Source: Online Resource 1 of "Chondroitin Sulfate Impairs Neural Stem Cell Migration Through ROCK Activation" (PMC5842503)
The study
The authors culture neural stem cells from the subventricular zone of adult C57BL/6 mice as neurospheres, and test how chondroitin sulfate (CS), a sugar chain of glial scar proteoglycans, added to a laminin substrate affects their migration, protrusions and adhesions.

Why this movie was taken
It is one of a pair (Online Resources 1 and 2) used to compare single-cell migration on laminin and on laminin + CS. The caption does not say which is which; from the file order this one is probably laminin alone, but that is not certain. Neurospheres were dissociated, and single cells were plated on coated glass-bottomed dishes, left about 20 min to adhere and filmed at 37 °C by phase contrast with a ×10 objective. There is no fluorescent marker: the coloured, numbered dots mark individually tracked cells and the coloured lines their routes (ImageJ tracking). Single panel, one frame every 5 min for 18 h. No scale bar or clock in the frames.

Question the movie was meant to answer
How do single neural stem cells move on this substrate over 18 h: how far, how fast and along what paths?

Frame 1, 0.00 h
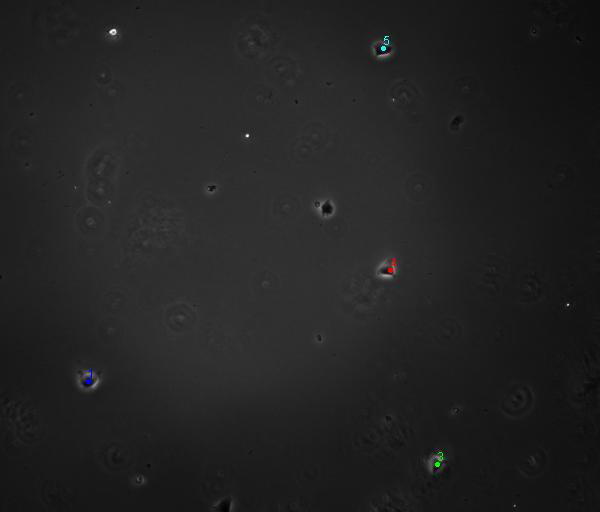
These are neural stem cells from the adult mouse subventricular zone, taken out of their neurospheres and scattered as single cells on a coated dish, probably laminin alone. Such cells generally grip laminin through integrins, mainly those containing β1. Ligand binding clusters the integrins into adhesions that couple to actin. Rac-driven actin polymerisation then pushes the front outward, while myosin II contraction and adhesion release bring up the rear. In other work, CS proteoglycans oppose this by weakening integrin signalling and by acting through receptors such as PTPσ, which raise Rho activity. The paired movies test whether CS changes how far, how fast and how straight the cells travel.

The cells have attached but are barely polarised, as expected about 20 min after plating. Cell 1 is still nearly round, with the phase halo of a thick, little-spread body. The tracked cell near the centre is already angular, almost triangular, so it has probably begun to pull on a few adhesion points. Cell 5 is compact, and no long leading process is resolved on any cell. The tracked cells sit many cell diameters apart, so early movement should reflect cell and substrate rather than neighbour contact. No routes exist yet, so motility cannot be judged.

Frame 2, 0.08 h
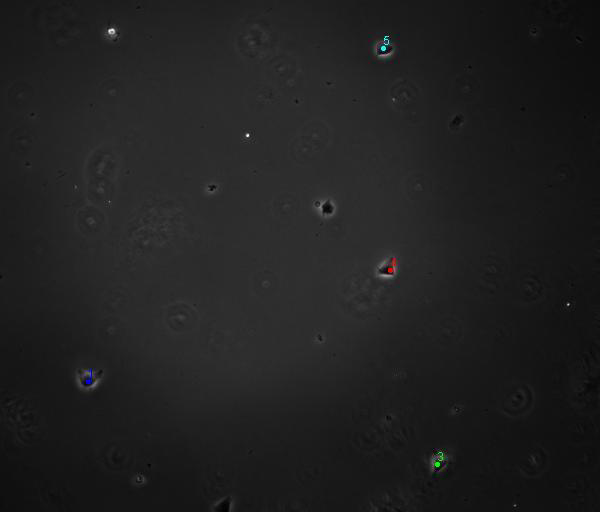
The cells are still spreading and probing their substrate, and none has begun to migrate. All four tracked bodies stay essentially where they were over these 5 min. Cell 1 changes most: a short, dark projection on one shoulder becomes more distinct and stands a little further from the body, while the thick, haloed body stays put. Small bumps already flanked this cell at the start, so "nearly round" was too simple.

The projection is probably an early actin-driven protrusion testing for integrin footholds. Without net traction or release elsewhere, it would reshape the edge without moving the body. A membrane bleb or attached debris could look similar at ×10, and the tracking label hides part of the cell. A process that lengthens and is followed by the body would favour true protrusion. The triangular cell near the centre keeps its shape, which fits stable anchorage. One interval is too short to compare speeds or judge the coating.

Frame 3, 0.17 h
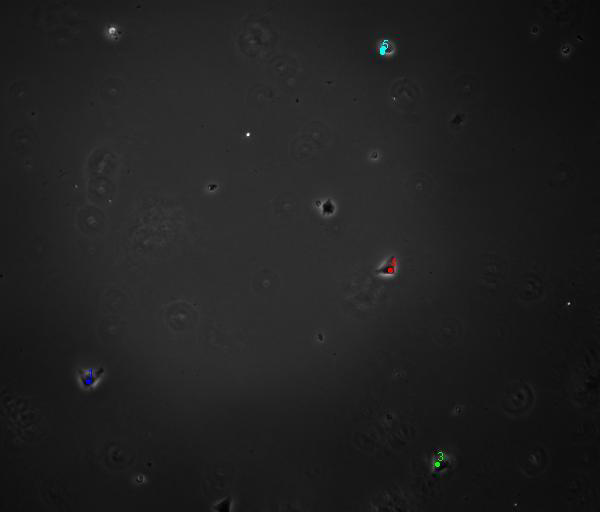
The cells are still remodelling their edges rather than travelling. The triangular cell near the centre draws one corner out into a narrower, longer tip while its body stays put. This qualifies my reading of stable anchorage: the body is held, but the edge is active. Actin-driven extension could produce the taper, but so could contraction pulling the membrane in around a fixed adhesion. Cell 1 keeps its shoulder projection, now slightly longer and clearer. That favours a true process over a brief bleb, although the body has not followed it.

Cell 5 looks rounder and brighter, probably because it has become thicker and less spread, with weaker or fewer adhesions; a focus change could contribute. Its body shifts only slightly, and its marker sits off-centre, so the first mark of a route is not evidence of migration. Two small refractile bodies also appear away from the tracked cells, probably late-settling cells or debris.

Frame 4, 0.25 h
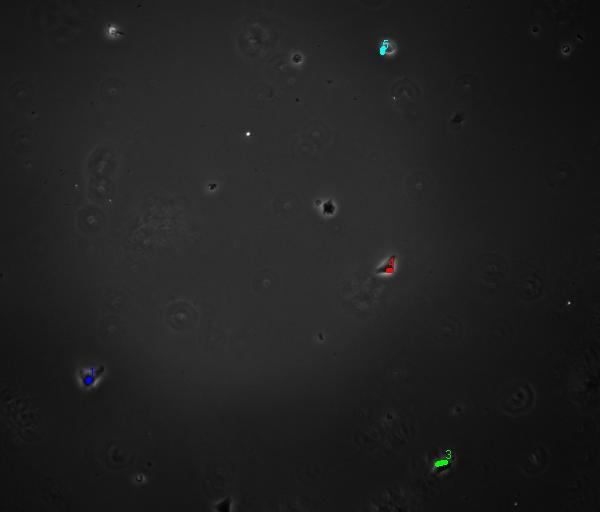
The cells are still building polarity without clear translocation. The triangular cell near the centre keeps its base and side corner in place while its upper corner becomes slightly longer and sharper. This suggests the cell is strung between held points, probably with actin pushing or actomyosin tension narrowing the corner. Cell 1 also keeps its projection while its body stays put. That process has now lasted several intervals, which makes a transient bleb less likely. Cell 3 gains the longest new route segment, but its dark body moves far less than its marker, so much of the step may reflect where the cell was clicked.

An untracked cell in the far corner of the field, on cell 1's side, now shows a short, dark projection. Early protrusion may therefore not be limited to the tracked cells, but on so round and bright a body a bleb is equally likely. One refractile body between cell 5 and the triangular cell has gone and another has come into focus beside cell 5, as expected if some cells or debris are still loose.

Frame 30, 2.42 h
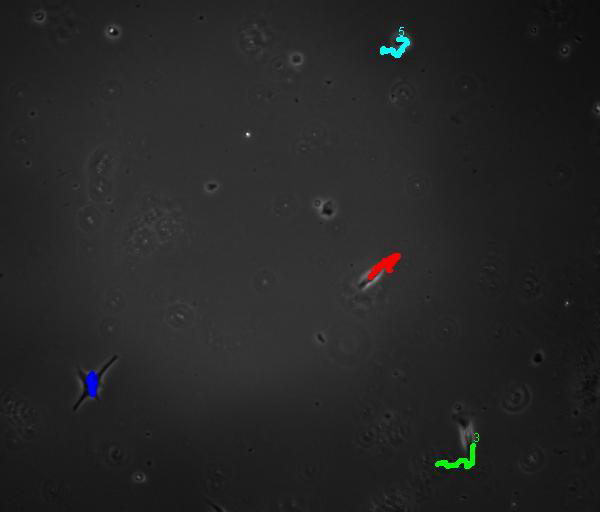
The cells have now polarised, but polarity turns into travel only where one process wins. Cell 3 shows this best: after a short sideways drift, it sends a long process out at nearly a right angle to its route. Then, in the last 20 min or so, its body advances quickly along that process. This extend-then-follow sequence resembles saltatory migration in SVZ-derived neuroblasts, where adhesions at the front hold while actomyosin and microtubule motors move the nucleus. The machinery here is inferred.

Cell 1 draws out opposing long processes, mostly by 1 h, yet barely moves, probably because their pulls balance. The central cell becomes a spindle and shuttles along its own axis, ending displaced away from its formerly sharpened corner, so that corner did not set a lasting front. Cell 5 stays compact and wanders slightly, without a resolved process.

The untracked corner cell loses its projection and most of its brightness by about 0.75 h. It leaves a small, ringed body with a dark crescent that stays put, so the projection was probably a bleb on a failing cell rather than exploratory protrusion.

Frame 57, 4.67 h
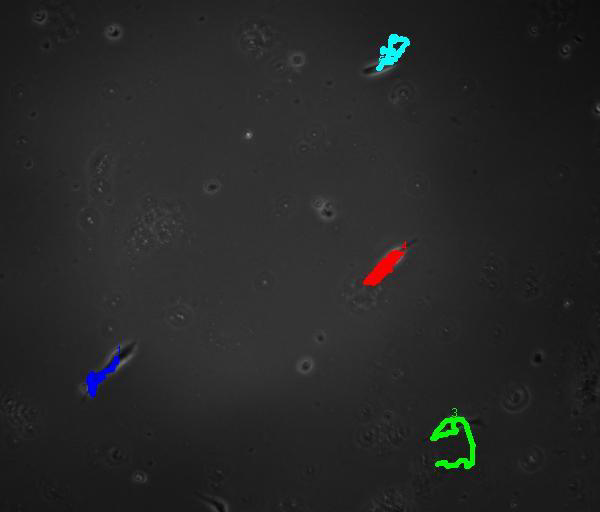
The cells now polarise and move repeatedly, but most do not keep one front. Cell 1 finally breaks symmetry: its side processes are lost, the process pointing toward the central cell thickens, and from about 3.5 h the body glides along it while the rear shortens. This supports the idea that balanced pulls had held it, with weakened rear adhesion and actomyosin contraction probably tipping the balance. A small, haloed round body, perhaps a loose cell fragment, appears against the cell's flank at about 2.5 h and stays behind as it moves.

Cell 3 turns sharply and extends a long, briefly forked process with its body following. By 4.33 h that process has gone, and the cell then doubles back toward its opposite process, so extension alone does not commit it to a direction. The central cell (4) keeps shuttling over the same short axis, ending back near its once-sharpened corner; I was too quick to dismiss that end. Its two poles probably alternate in protrusion and grip, perhaps by exchanging Rac and Rho activity.

Cell 5 stays compact until about 3.5 h, then elongates and shifts toward its new process. Path length is therefore outrunning net displacement, most clearly in cell 4.

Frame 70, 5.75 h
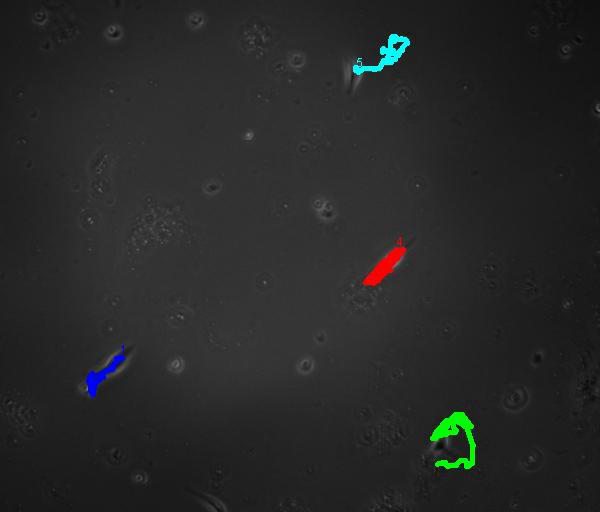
The cells still turn protrusion into travel, but the front that wins keeps changing. Cell 5, the most productive, first follows the process it had made: its body advances into it until about 5.2 h and the cell shortens. It then re-elongates at nearly a right angle to its route by 5.6 to 5.75 h. The old front has probably lost Rac-driven protrusion while adhesions at new sites took the load, as in cell 3's first turn.

Cell 3 continues toward its opposite process until about 5.0 h, then reverses. By 5.75 h its dark body lies back near the far end of that arm, with most of the return in the last 10 min or so. That slow-then-fast rhythm fits tension released as one end detaches, though this is a guess.

Cell 1 stays elongated but gains little ground, so breaking symmetry did not give it sustained speed. Cell 4 still shuttles on its old axis, keeping a fine process at its sharpened end. Turning and reversal, more than immobility, limit net displacement in cells 3 and 4.

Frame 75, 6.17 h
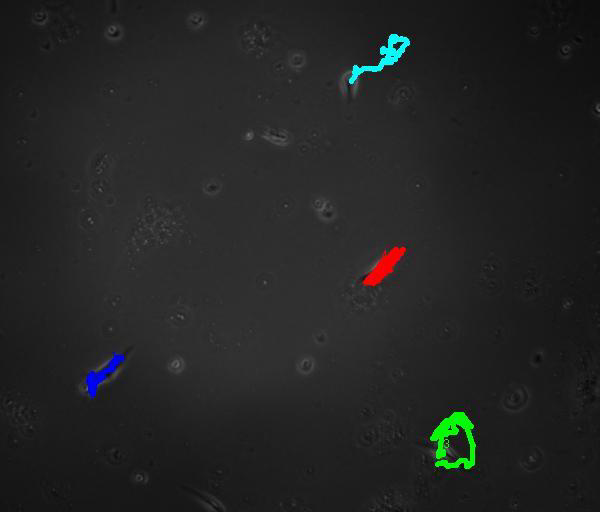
The cells still follow their newest process, but the net gain differs sharply between them. Cell 5 repeats extend-then-follow: from about 6.0 h its body slides into the process it made at nearly a right angle to its route, and by 6.17 h it is shorter, with a rounded rear and a tapered front. The new front has therefore borne traction, probably through integrin adhesions while myosin II pulled up the rear.

Cell 4 swaps poles again. Its fine process at the sharpened end fades by about 6.0 h as the body slides to the opposite end, where a dark tip emerges. Loss of grip at one pole probably lets tension carry the body to the other.

Cell 3 turns back toward its starting point, almost closing its loop, and ends drawn out with thin processes on opposite sides. Its long path has left little net displacement. Cell 1 keeps its leading process, but its body holds or slips back slightly, so that process is not yet pulling productively.

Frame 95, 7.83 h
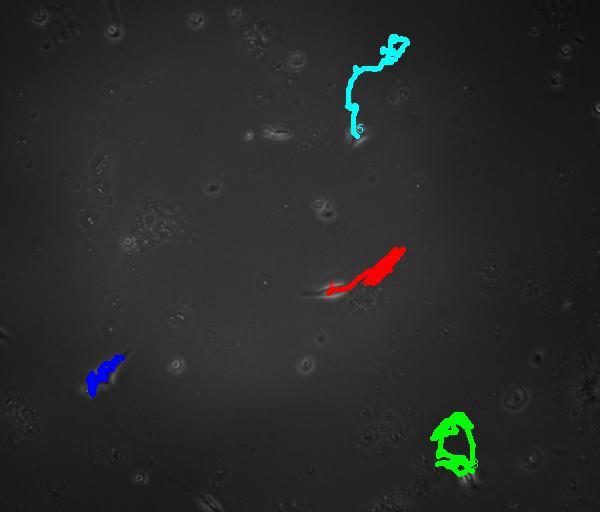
Cell 4 finally commits to one front. The dark tip that emerged at the end away from its once-sharpened corner lengthens, and from about 6.5 h the body follows it off the old shuttling axis, still keeping a process ahead at 7.83 h. The route bends gradually toward cell 1's side as the process swings round, so the front appears to steer. The simplest reading is that the opposite pole lost its grip or protrusive activity, letting Rac-driven extension and myosin II traction work in one direction. My picture of simple alternation therefore no longer fits this cell.

Cell 5 advances until about 6.75 h, then halts and pulls out short processes on opposite sides, across its route, at about 6.9 to 7.2 h. It withdraws both, points a process forward again and resumes nearly the same heading before veering at the end. Side protrusions therefore need not replace an established direction.

Cell 3 moves back and forth inside its loop before edging just outside it after about 7.3 h, with little net gain. Cell 1 slips back by roughly one cell diameter between 6.2 and 7.0 h, losing most of the ground it had gained, although its leading process stays out. A flank projection then becomes clearer, perhaps renewing competing pulls. The front had probably held without bearing enough traction to keep the body forward.

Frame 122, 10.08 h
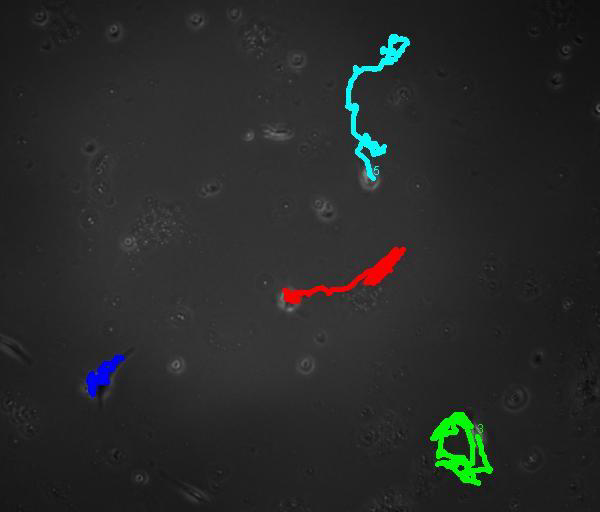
Cell 4 loses the front I said it had committed to, so that polarity was a run of about 2.5 h. Its body follows the leading process until about 9.0 h, but the tip broadens and seems to fork at 8.58 h, then a single process points sharply off the route. From about 9.3 h the cell rounds up and stalls while that process thins, and it has faded from view by about 9.8 h. A short, faint process then shows on another side of the still-round body. Competing fronts followed by adhesion loss and cortical contraction could explain this. Rounding before mitosis is an alternative that only a later division would support.

Cell 5 elongates across its heading, wavers and backtracks until about 9.3 h, then advances again, ending compact. Unlike cell 4, it moves while shortened, so rounding alone does not mean arrest.

Cell 3 leaves its loop, then turns and runs back alongside it, again cancelling net gain. Cell 1 stays put with dark processes at opposite ends, supporting renewed balanced pulls. An untracked spindle-shaped cell edges into the field on cell 1's side.

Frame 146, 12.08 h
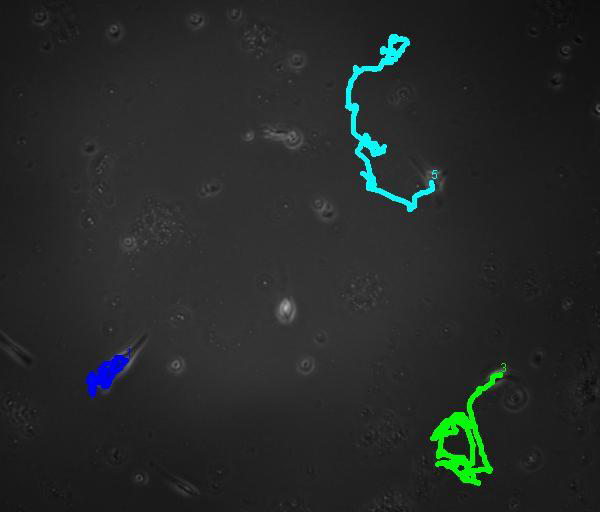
Cell 3 finally converts its motility into net displacement. From about 10.4 h its body follows a process pointing out of its loop. That process shortens at about 11.2 h, and by 11.6 h a new one points well to the side. The body takes it up and travels on without doubling back to 12.08 h. The run therefore survives a change of front: new adhesions probably took the load before the cell retreated, where earlier fronts collapsed.

Cell 5 draws out opposing processes across its route by 10.75 h. One wins: the body slides into it, fastest between about 11.1 and 11.4 h, then the cell shortens and turns sharply. It is compact at 11.75 h and re-extends thin processes by 12.08 h, so rounding again precedes a new choice of direction.

Cell 1 loses its opposing dark process at about 10.5 h and lengthens toward the central cell. Its body then creeps forward by about one cell diameter, regaining the ground it had lost earlier and passing it slightly. Losing the competing pull therefore goes with slow travel.

Cell 4 stays rounded, shifts slightly and is bright and lens-shaped once its route disappears. Its tracking has ended, but the cell remains. The dark central streak could suggest division, but no two daughters are resolved; rounding from weak adhesion or ill health also fits.

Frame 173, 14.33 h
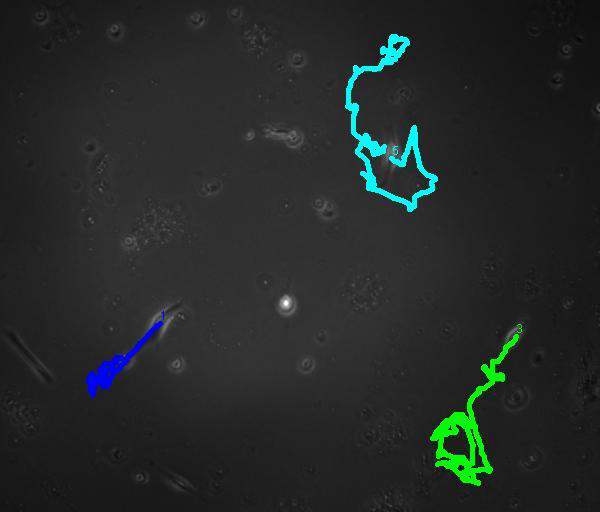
Cell 1 speeds up along its long-held process. Its creep continues until about 13 h, then its pace roughly doubles and it glides toward the central cell, leaving the site where it had shuffled for most of the movie. The front has probably kept its grip while the rear released and myosin II pulled it up. By 14.33 h its tip runs past a fixed piece of debris, which can look like a second branch.

Cell 3 turns off its route at about 12.4 h, sending short processes across its heading and slipping back slightly. It withdraws them, stays round from about 12.8 to 13.4 h, then re-elongates and resumes nearly its old heading. Like cell 5 earlier, it can try another direction and return to the first.

Cell 5 slides into a new process until just after 13.17 h, shortens, and doubles back. By 14.33 h it is drawn out again beside ground it crossed hours earlier, so its long path is losing net displacement.

Cell 4 remains a single bright, round body after more than 4.5 h, which makes mitosis unlikely. Very faint thin processes project from opposite poles, so it is probably not fully detached. Lost adhesion or ill health fits better.

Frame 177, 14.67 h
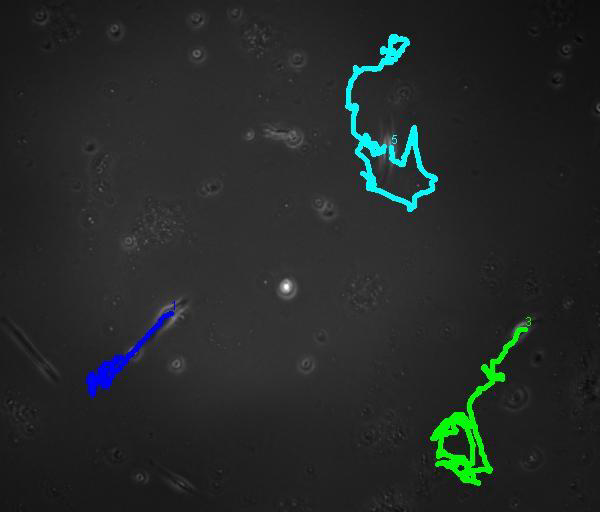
Several cells are now turning polarity into steady forward movement. Cell 1 keeps gliding along its route toward the central cell with one dominant dark tip, passing over the edge of a fixed piece of debris without turning. The tip has probably kept its integrin grip, although an elongated rear still trails behind.

Cell 4 changes my reading most. Its bright, compact body advances over all four intervals, by about two-thirds of a cell diameter in 20 min, covering as much ground as cell 1 while neighbouring debris stays put. It moves along the axis of its faint polar processes and becomes slightly pointed on the leading side. Rounding was therefore not lasting arrest. The body may be reeled along a thin process that still grips, though loose attachment and passive drift remain possible, and the movement does not show that the cell is healthy.

Cell 5 stays drawn out with fine processes at both ends, and its body slides along that axis. Cell 3 gains ground more slowly, then sidesteps slightly. The untracked spindle near the edge lengthens, probably extending its front before its rear releases.

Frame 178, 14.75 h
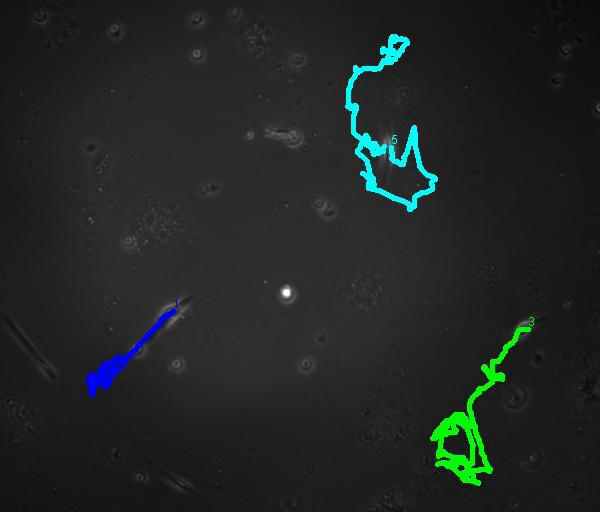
Cell 1 is now bringing up its rear as well as pushing its front, so this step carries the whole cell. Its dark leading tip reaches slightly further along the same heading while the trailing end, which had lagged, moves up by a similar small amount. The front adhesions are probably still bearing load as myosin II contraction and adhesion release free the rear. The irregular outline on its flank is at least partly the fixed debris it is passing over, and this does not deflect it.

Cell 4 reverses. Its round, bright body slips back by about a fifth of a cell diameter, giving up nearly a third of the ground it gained in the previous 20 min, while the speck beside it stays put. That excludes stage drift. A recoil like this fits a loosely held body, pulled by a thin process that yields or swaying passively, better than steady crawling.

Cell 3's sidestep now looks more like a turn, because its body shifts again the same way, behind a faint process on that side. Cell 5 hardly moves and stays drawn out, perhaps held by opposing pulls.

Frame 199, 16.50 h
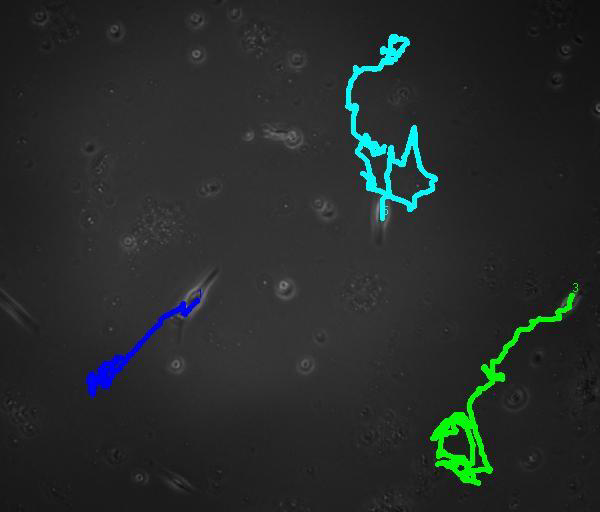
Cells 1, 3 and 5 all gain ground, and cell 1 shows how a competing branch can delay a cell without redirecting it. It advances, then by 15.67 h has sent a second dark process off its rear flank. While that branch lengthens, its body stalls and slips back slightly for roughly half an hour. A small, round, haloed body at its trailing end meanwhile moves up to the cell body, so the rear is shortening even during the stall. The round body may be an attached fragment towed along or a lobe of the cell. By 16.50 h the branch is fainter but still out, and the body moves on behind its long leading process. Front traction has probably come to outweigh the branch's pull.

Cell 5 resolves its opposing pulls: after a slow start its body slides along its own axis behind a persistent process, crossing its earlier route. Cell 3 completes its turn, then bends back toward its former heading, so the front steers without collapsing.

Cell 4 stops after about 15.0 h, then between about 15.6 and 15.8 h abruptly loses roughly two-thirds of its peak brightness without visibly spreading. Nearby debris keeps its contrast, so focus does not explain this. Death with loss of contents is the most plausible reading, but nothing here tests viability.

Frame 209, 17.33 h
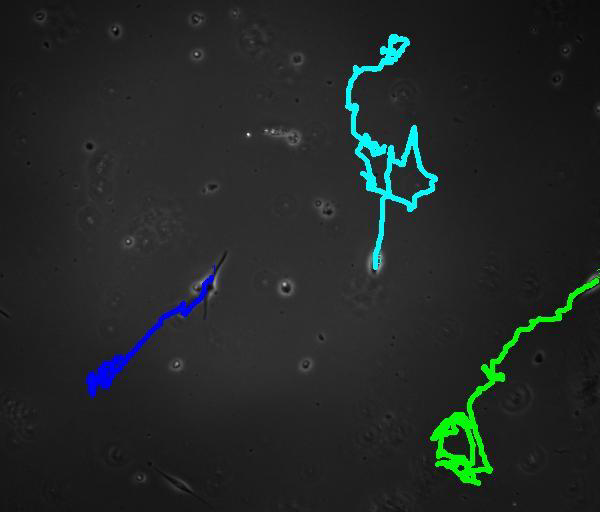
Cells 1, 3 and 5 are now all in sustained runs, with no reversals. Cell 5 moves furthest, about two cell diameters in 50 min, gliding almost straight at a nearly even pace. Its body slides into the dark process ahead until little of it shows at 17.33 h. Adhesion turnover and rear contraction are probably balanced here, unlike its earlier stop-and-go movement; in previous cycles this compact shape preceded either a turn or resumed travel.

Cell 1 gains less ground, but its rear comes forward behind a persistent leading tip. The old side branch shrinks where it stood and is almost gone by about 16.9 h, while a new spur sprouts further forward on the same flank and lengthens to 17.33 h. The cell keeps moving throughout, so a side branch need not stall it. The small round body now rides on its opposite flank.

Cell 3 holds its heading and reaches the field edge, while an untracked spindle leaves on the opposite side, so leaving the field will cut off measured displacement. The round body I take to be cell 4 stays put as a ringed body with a dark crescent. Its contrast sharpens when the whole image is refocused at about 16.67 h, but its overall brightness does not recover, so the earlier dimming still stands as a sign of probable death.

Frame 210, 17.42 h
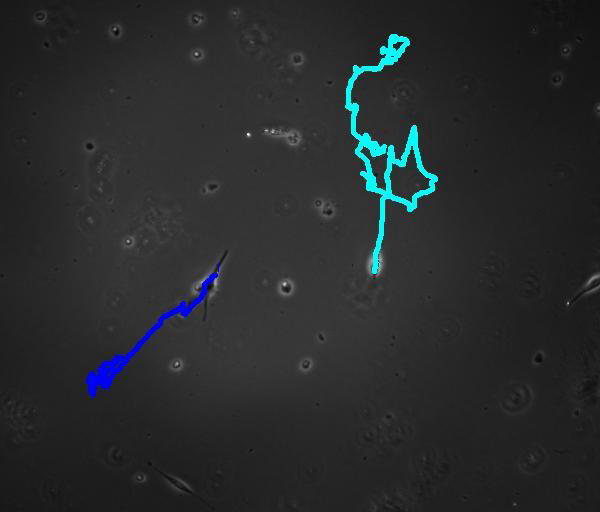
Cell 3's tracking stops here because the cell reaches the field edge, not because it stops moving. With its route erased, the cell shows a spindle body and a long tapering rear process that lies back along the path it just took. The rear therefore follows the front through its turns. The process ends beside a small bright speck that has lain at that spot on the dish since the start, so the cell ran over it and the speck is not part of the cell. The end of the tail is probably still gripping the substrate, to be freed by adhesion turnover and myosin II tension. The process was hidden under the route, so it need not be new. Cell 3's measured displacement, about ten early-body diameters from its start, is now a minimum.

Cell 5 edges forward on the same heading, with only a short dark tip ahead. Cell 1 changes little: its leading tip and backward-pointing side process both persist, so its marker's small step is weak evidence of travel. The spindle leaving on the opposite side has now gone completely.

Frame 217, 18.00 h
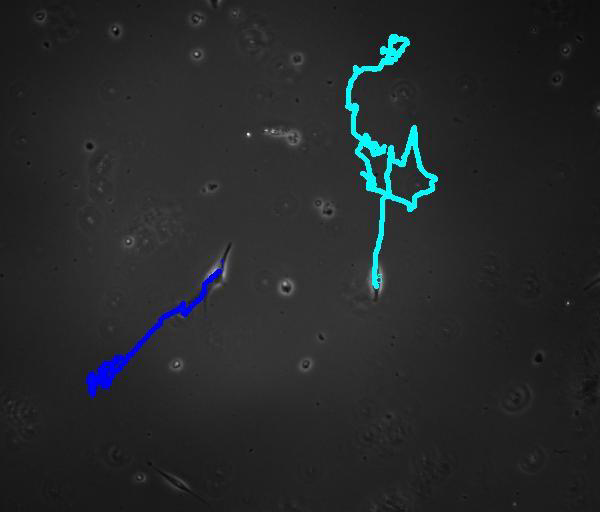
Cells 1, 3 and 5 end the movie still migrating, each drawing up its rear or following a lasting front. Cell 1's body narrows and slides forward behind the persistent tip. The small round body on its flank merges with its outline by about 17.75 h, either drawn into the cell or hidden against it. Its backward-pointing process stays out while the body moves and fades only in the last 10 min or so. Focus fooled me here before, but nearby debris stays sharp, so myosin II tension has probably freed an old adhesion. Cell 5 keeps its heading at a slower pace, its dark tip lengthening ahead of the body.

Cell 3 has left except for its tail. The tip pulls clear of the fixed speck on the dish and follows the cell out, so its rear adhesions are letting go in turn. Cell 4's presumed round body stays put.

Over 18 h these cells moved intermittently: cell 1 shuffled for hours before a fairly straight run, while cell 5's loops lengthened its path far beyond its displacement. This movie alone cannot show what CS changes.

